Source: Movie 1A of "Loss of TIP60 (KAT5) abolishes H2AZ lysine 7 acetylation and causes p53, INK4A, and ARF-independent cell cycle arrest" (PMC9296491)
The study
The authors delete the TIP60 gene in cultured cells, using inducible cre or doxycycline-inducible CRISPR/Cas9, and examine proliferation, survival, histone acetylation and transcription.

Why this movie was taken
It is the untreated control of a set of three. The cells are iC-TIP60 U2OS (human osteosarcoma) cells, which carry Cas9 and a doxycycline-inducible guide RNA against TIP60. No doxycycline was given, so Cas9 is expressed but the guide RNA is not induced. The companion movies show cells freshly treated, or pre-treated for 3 days, with doxycycline. Single panel: brightfield (grey) overlaid with GFP fluorescence (green). GFP marks the guide RNA system; it is not a reporter of TIP60 or of cell cycle stage. Cas9 is tagged with mCherry, which is not shown. IncuCyte S3 system, x10 objective, 37 °C. Field 1.75 x 1.29 mm, scale bar 400 µm. The printed clock runs from 0 to 2 d 12 h over 31 frames, about 2 h apart.

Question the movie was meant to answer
How do these cells behave over time, in division, number and shape, when TIP60 deletion is not induced?

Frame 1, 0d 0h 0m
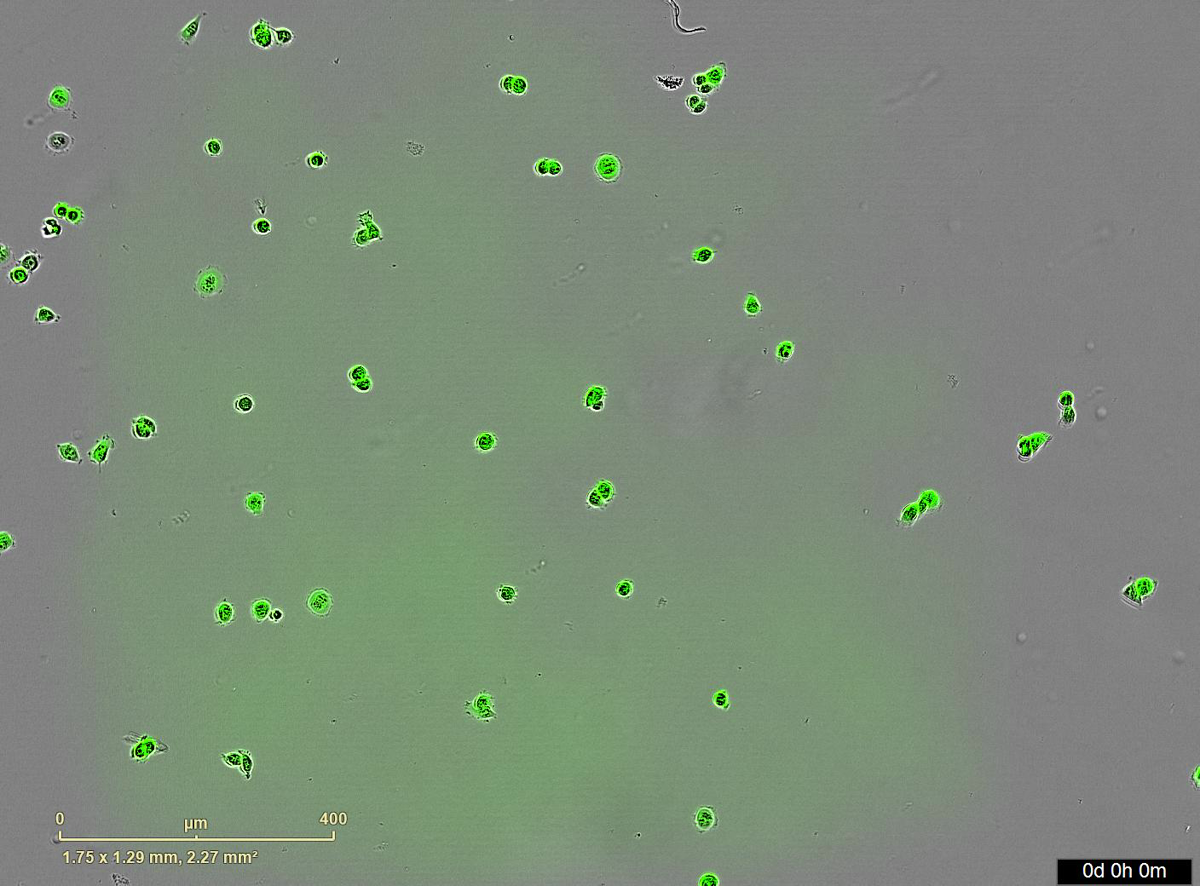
These are U2OS cells, adherent human osteosarcoma cells that normally flatten on plastic, crawl and divide about once a day. Each should carry two parts of a gene-cutting system: Cas9, which is already expressed, and a guide RNA against TIP60 that is transcribed only when doxycycline is present. Without the guide, Cas9 has nothing directing it to the gene, so TIP60 should remain intact and continue acetylating histones in chromatin, a role tied in other work to transcription and DNA repair. The movie therefore sets the baseline for spreading, division and survival against which TIP60 loss can be judged.

At this point the population is sparse, with roughly 65–70 cells, and most have barely spread. Many are compact and round, while some extend short spiky or ruffled edges or a tapered end, as cells do when they begin to grip the substrate. This probably means they were plated recently; so many round cells at once are unlikely all to be in mitosis. The touching pairs could be sisters, incompletely separated cells or chance neighbours, which one frame cannot resolve. Nearly all cells carry GFP at varying brightness, so they hold the guide system, but this signal does not show that the guide is being made. A few small, dark bodies may be dying cells or debris; one jagged body beside the upper cluster has no GFP, so it is already dead material rather than a living cell.

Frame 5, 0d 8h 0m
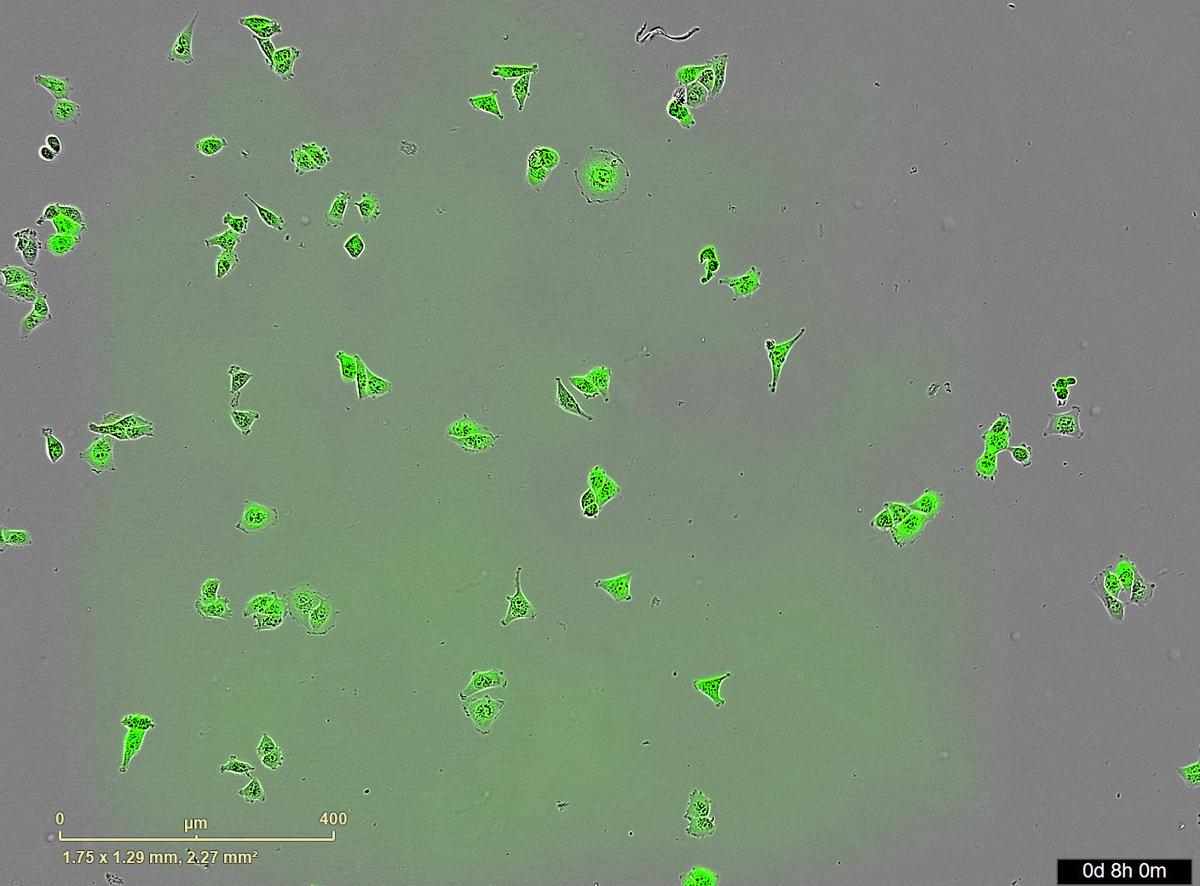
The cells have finished attaching and begun to divide. Over the first few hours most change from compact bodies into flattened polygons, triangles and spindles with protruding edges, as integrin adhesions and actin protrusion would produce. This supports the earlier view that most of the initial rounding was recent plating rather than mitosis.

Division is now clear in the group near the right edge: a well-spread cell at 4 h has become two round, attached daughters by 6 h, and both have flattened again beside their neighbours by 8 h. This brief rounding fits mitosis, with cortical tension rising and adhesions loosening before the daughters respread. A weakly GFP-positive cell near the left edge has probably just divided too, since a round doublet now sits in its place.

The population is now roughly 90 cells, though spreading also makes overlapping cells easier to count. One knobbly, compact cluster near the right edge could be dividing or blebbing. There is no widespread death, consistent with TIP60 remaining intact.

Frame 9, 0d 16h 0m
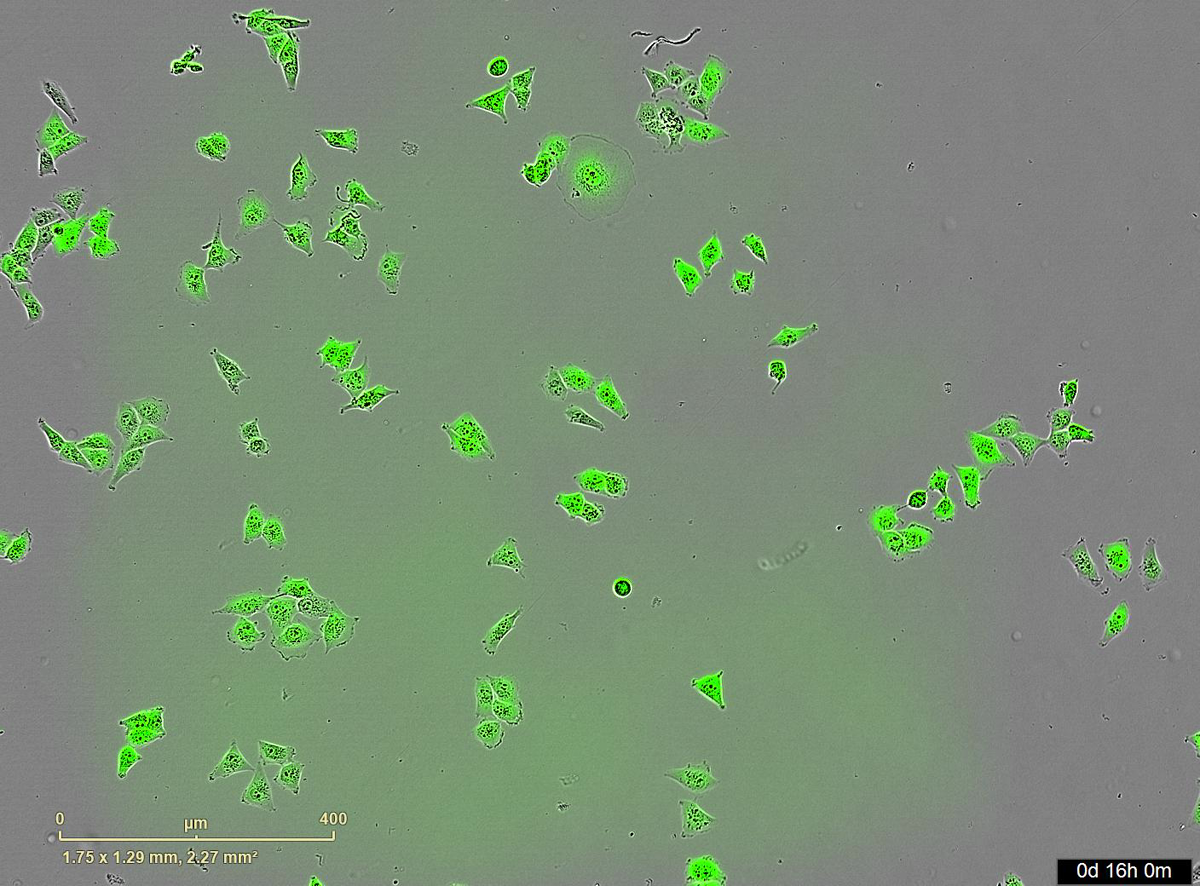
The population is now cycling steadily, and single lineages can be followed through division. In the sparse area right of centre, a spindle cell shortens by 10 h and is a rounded doublet by 12 h; its daughters have respread, still touching end to end, at 14 h and are apart by 16 h. Its upper neighbour goes from spread at 12 h to compact at 14 h and two cells at 16 h. The rounding lasts at most a few hours, as expected if spindle assembly and cytokinesis proceed normally. An isolated cell, flat at 14 h and round now, is probably entering mitosis.

Numbers reach roughly 130, and sisters often stay close, building small, probably clonal islands. The knobbly cluster near the right edge has flattened into several cells, favouring division over death. One very large cell keeps spreading without dividing and is now about 115 µm across; it may be polyploid, senescent or simply late in its cycle. The bubbly body in the upper cluster carries no GFP and was already lying beside that cluster at 0 h, so it is a dead remnant or debris swept along by the crawling cells, not a new death. Loss remains rare.

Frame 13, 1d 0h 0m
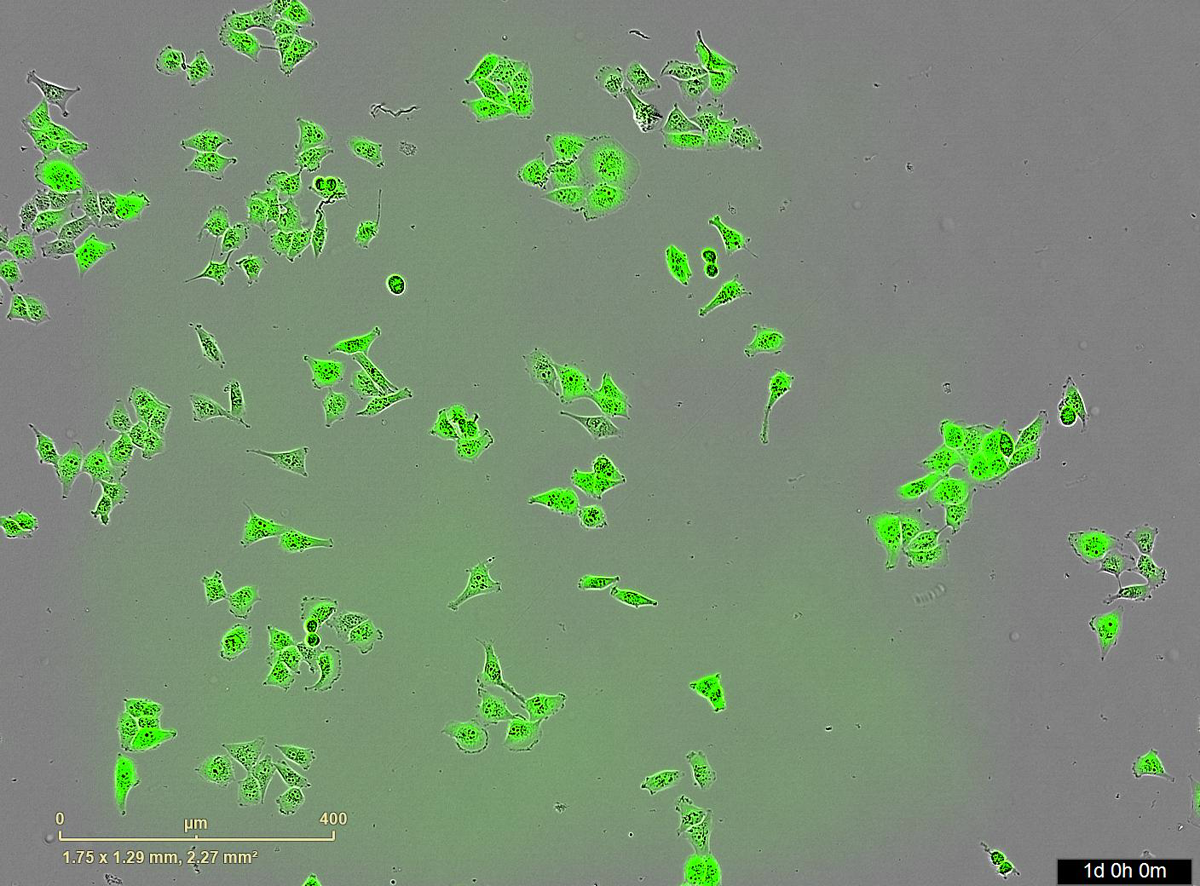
The population is in sustained, unsynchronised proliferation: the cells now number roughly 185–195, and different cells round up in each frame. The isolated round cell near the centre was indeed entering mitosis. It had given two daughters by 18 h, and these are now separate spindles. In the group left of centre, two neighbours rounded together at 18 h, and by 20 h about five flattened cells lay there, as expected if daughters rapidly rebuild their adhesions. Fresh round doublets at 24 h show that division continues.

Daughters then behave differently: some crawl apart with tapered tails, while others stay in contact and build islands, as in the upper centre and the right-hand cluster. Space is still plentiful, so crowding probably does not limit growth.

The very large cell has very probably divided. At 20 h it was one broad cell with a single big nucleus; by 22 h two fan-shaped cells shared its footprint, their lamellae turned away from each other inside the remains of its margin, and by 24 h both have respread. Size alone therefore did not mean it had left the cycle. No widespread death appears, consistent with intact TIP60, although the frames do not measure it.

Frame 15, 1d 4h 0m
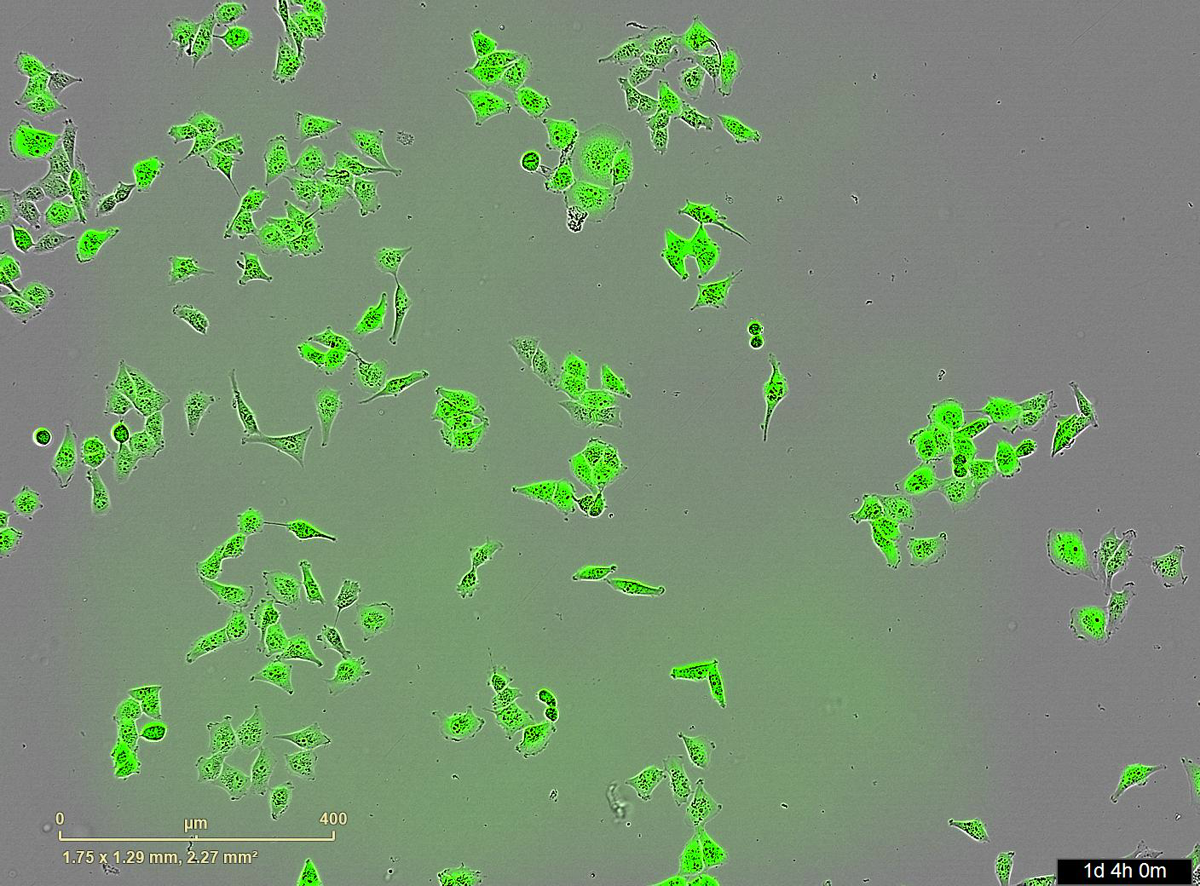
The population keeps dividing on schedule, now at roughly 215–230 cells, and rounding remains brief and reversible. In the upper-centre-right row, a spread cell at 26 h is a rounded doublet by 28 h, while its tailed neighbour stays flat. Left of centre, the isolated round cell of 24 h has become two spindles still joined end to end. In the central group, three of five neighbours are round at 26 h, and about eight flattened cells lie there by 28 h, so all three mitoses probably finished within about two hours of rounding. One round cell beside the upper-centre group has a dark midline bar, probably a metaphase plate.

The GFP-negative bubbly body has left the upper cluster and now sits under the upper-centre group. It is the same dead material seen since the start, carried from one group to the next, so no new apoptosis needs to be invoked. The two probable daughters of the very large cell lie side by side in that group, both broad and flat, so they are back in interphase.

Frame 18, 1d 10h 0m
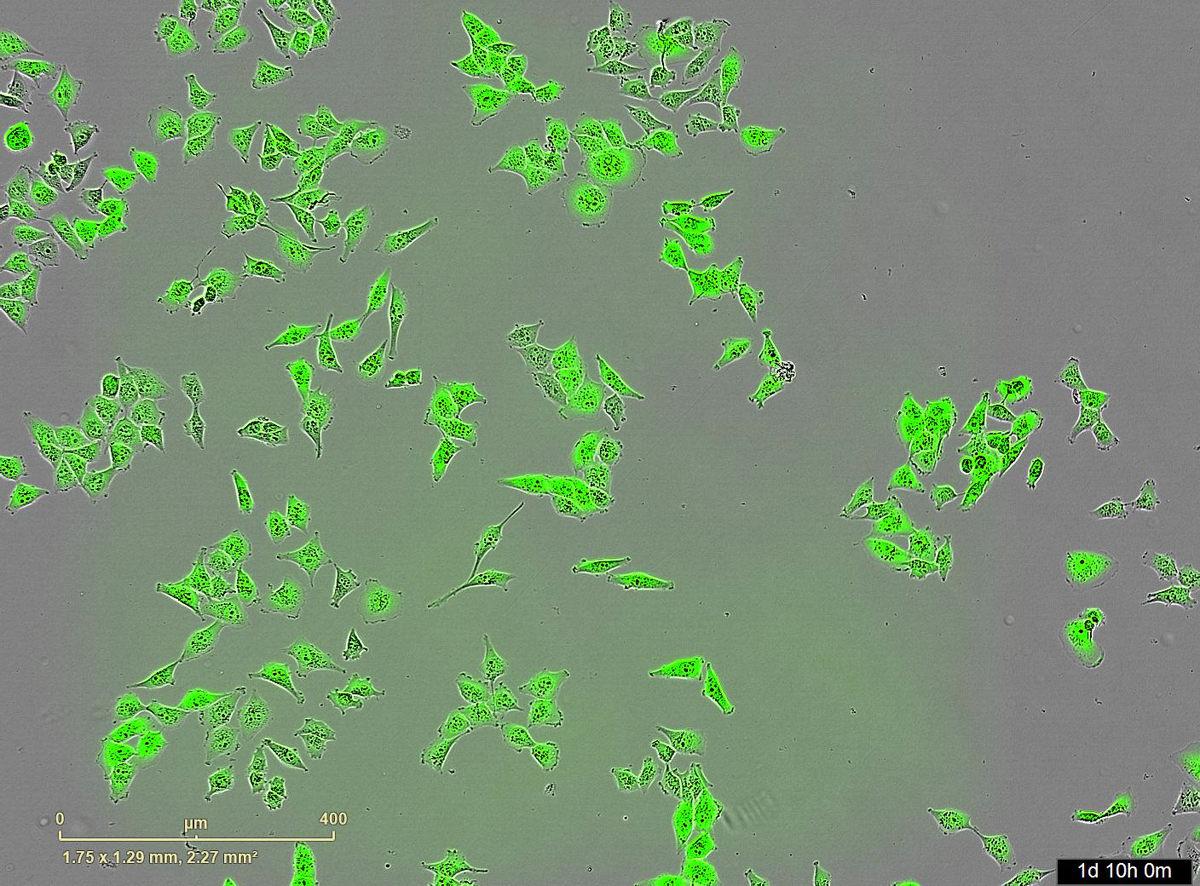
The population keeps expanding through brief, unsynchronised mitoses, now at roughly 290–310 cells. That is just over two doublings since plating, although early overlap and cells crawling in make this approximate. Near the right edge, two small cells beside the strongly GFP-positive pair are round at 32 h and have become flattened pairs by 34 h, so rounding, cytokinesis and respreading fit within about four hours. The barred round cell beside the upper-centre group had given way to flattened cells by 30 h, supporting metaphase.

In the left-hand island, the round cells of 28 h have divided and respread, and their progeny join into a larger sheet by 32 h. A member rounding there at 34 h suggests that contact is not stopping the cycle. Open substrate remains, so local crowding reflects division outpacing dispersal.

The bubbly body has moved from group to group, as a loosely attached dead remnant would when crawling cells push it. The two probable daughters of the very large cell are both broad, flat and undivided at 34 h, about 12 h after they appeared.

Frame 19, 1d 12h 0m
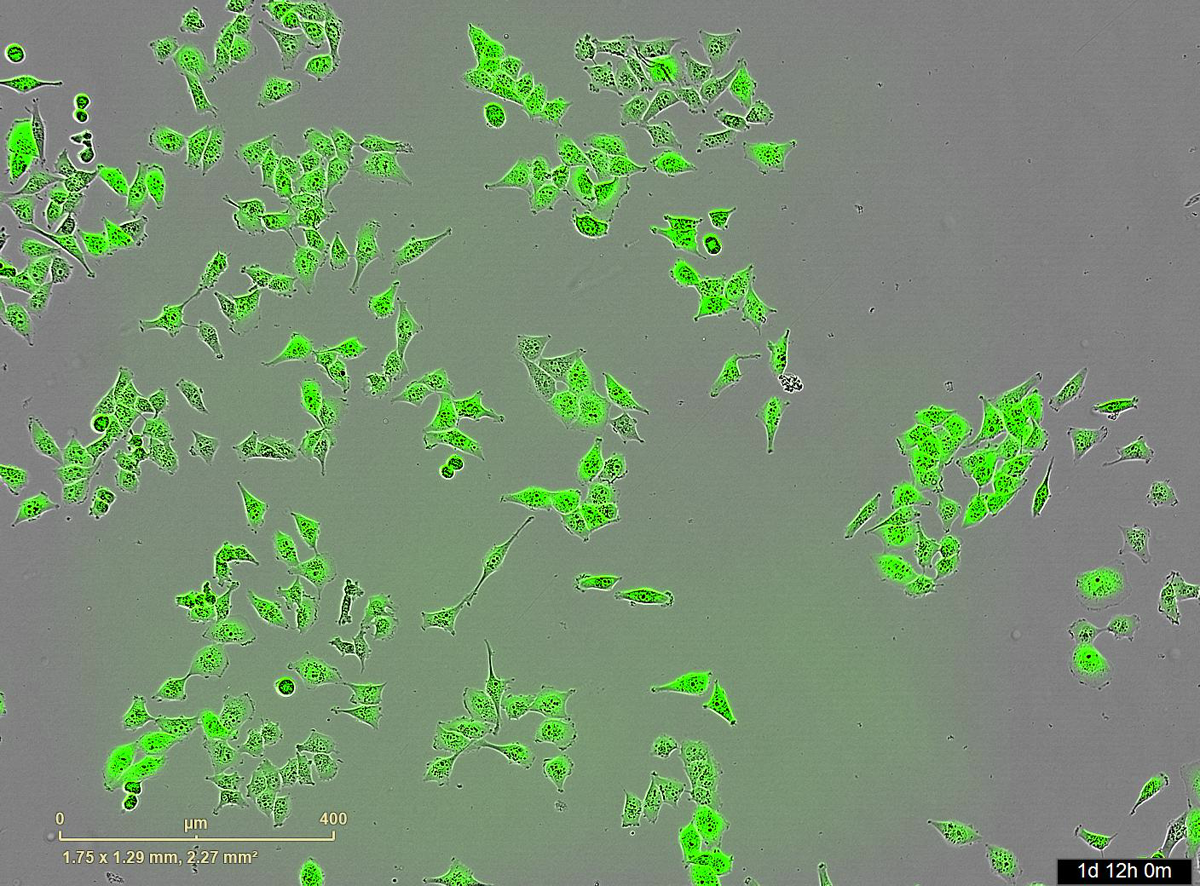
Mitotic exit and new mitotic entry are running side by side, keeping the population expanding at roughly 310–330 cells. In the right-hand cluster, the round doublets of 34 h have flattened by 36 h. Beside the broad, strongly GFP-positive cell just to their right, a small doublet has become two spread daughters, so these cells rebuilt their adhesions within about two hours.

Meanwhile the left-hand island holds a round cell and new doublets, so cells are still dividing despite contact; whether the round cell is the one from 34 h is unclear. Isolated round cells and doublets elsewhere show unsynchronised entry, and one right of the upper-centre group has two dark bands with a bright gap between them, probably sister chromatids parting in anaphase.

The two daughters of the very large cell have reached mitosis together. The larger has been replaced by two fan-shaped cells sharing its footprint, the same pattern its mother left at 22 h, and its sister has just contracted into a compact crescent. That puts their cycle near 14 h, and shows that this large lineage is proliferating rather than senescent. A knobbly, weakly GFP-positive cluster at upper left could be blebbing after division or dying. The drifting bubbly remnant persists, but there is no wave of death.

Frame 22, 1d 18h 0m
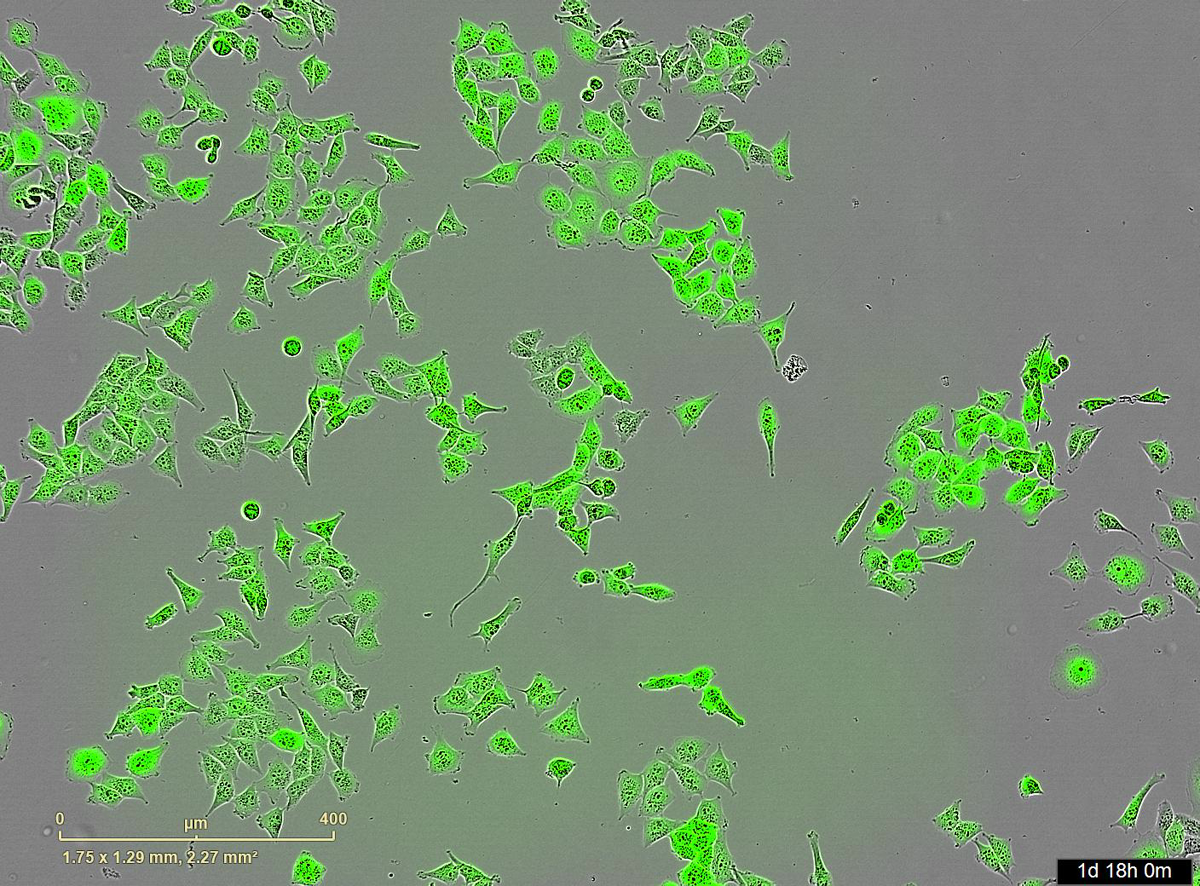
Proliferation continues unsynchronised, now at roughly 390–430 cells, and neighbouring cells pass through mitosis one after another. In the strongly GFP-positive pair low and right of centre, one cell is round at 38 h and its daughters are elongated by 40 h, just as its partner becomes a compact doublet; by 42 h that one has respread too. In the upper-centre group, the compact second daughter of the very large cell is dark and rounded at 38 h, and two spread cells lie there by 40 h. The neighbouring cluster has grown from about eight to about fourteen flattened cells.

The left-hand island is now a flat sheet with no obvious round cell. Its last divisions have finished, but one frame cannot show whether crowding is slowing the cycle. Two broad, bright cells near the right edge behave differently: they are the daughters of the cell that divided at about 6 h, and neither has divided in the 36 h since. Their sharing this fate suggests that something inherited from the mother, such as p53–p21 signalling after DNA damage, may be holding them, but this is a guess.

The earlier knobbly cluster at upper left has given way to spread cells, favouring division over death. Nearby, a new three-lobed cluster could be multipolar division or blebbing, and a dark, bubbly cell may be dying. Such cases remain isolated.

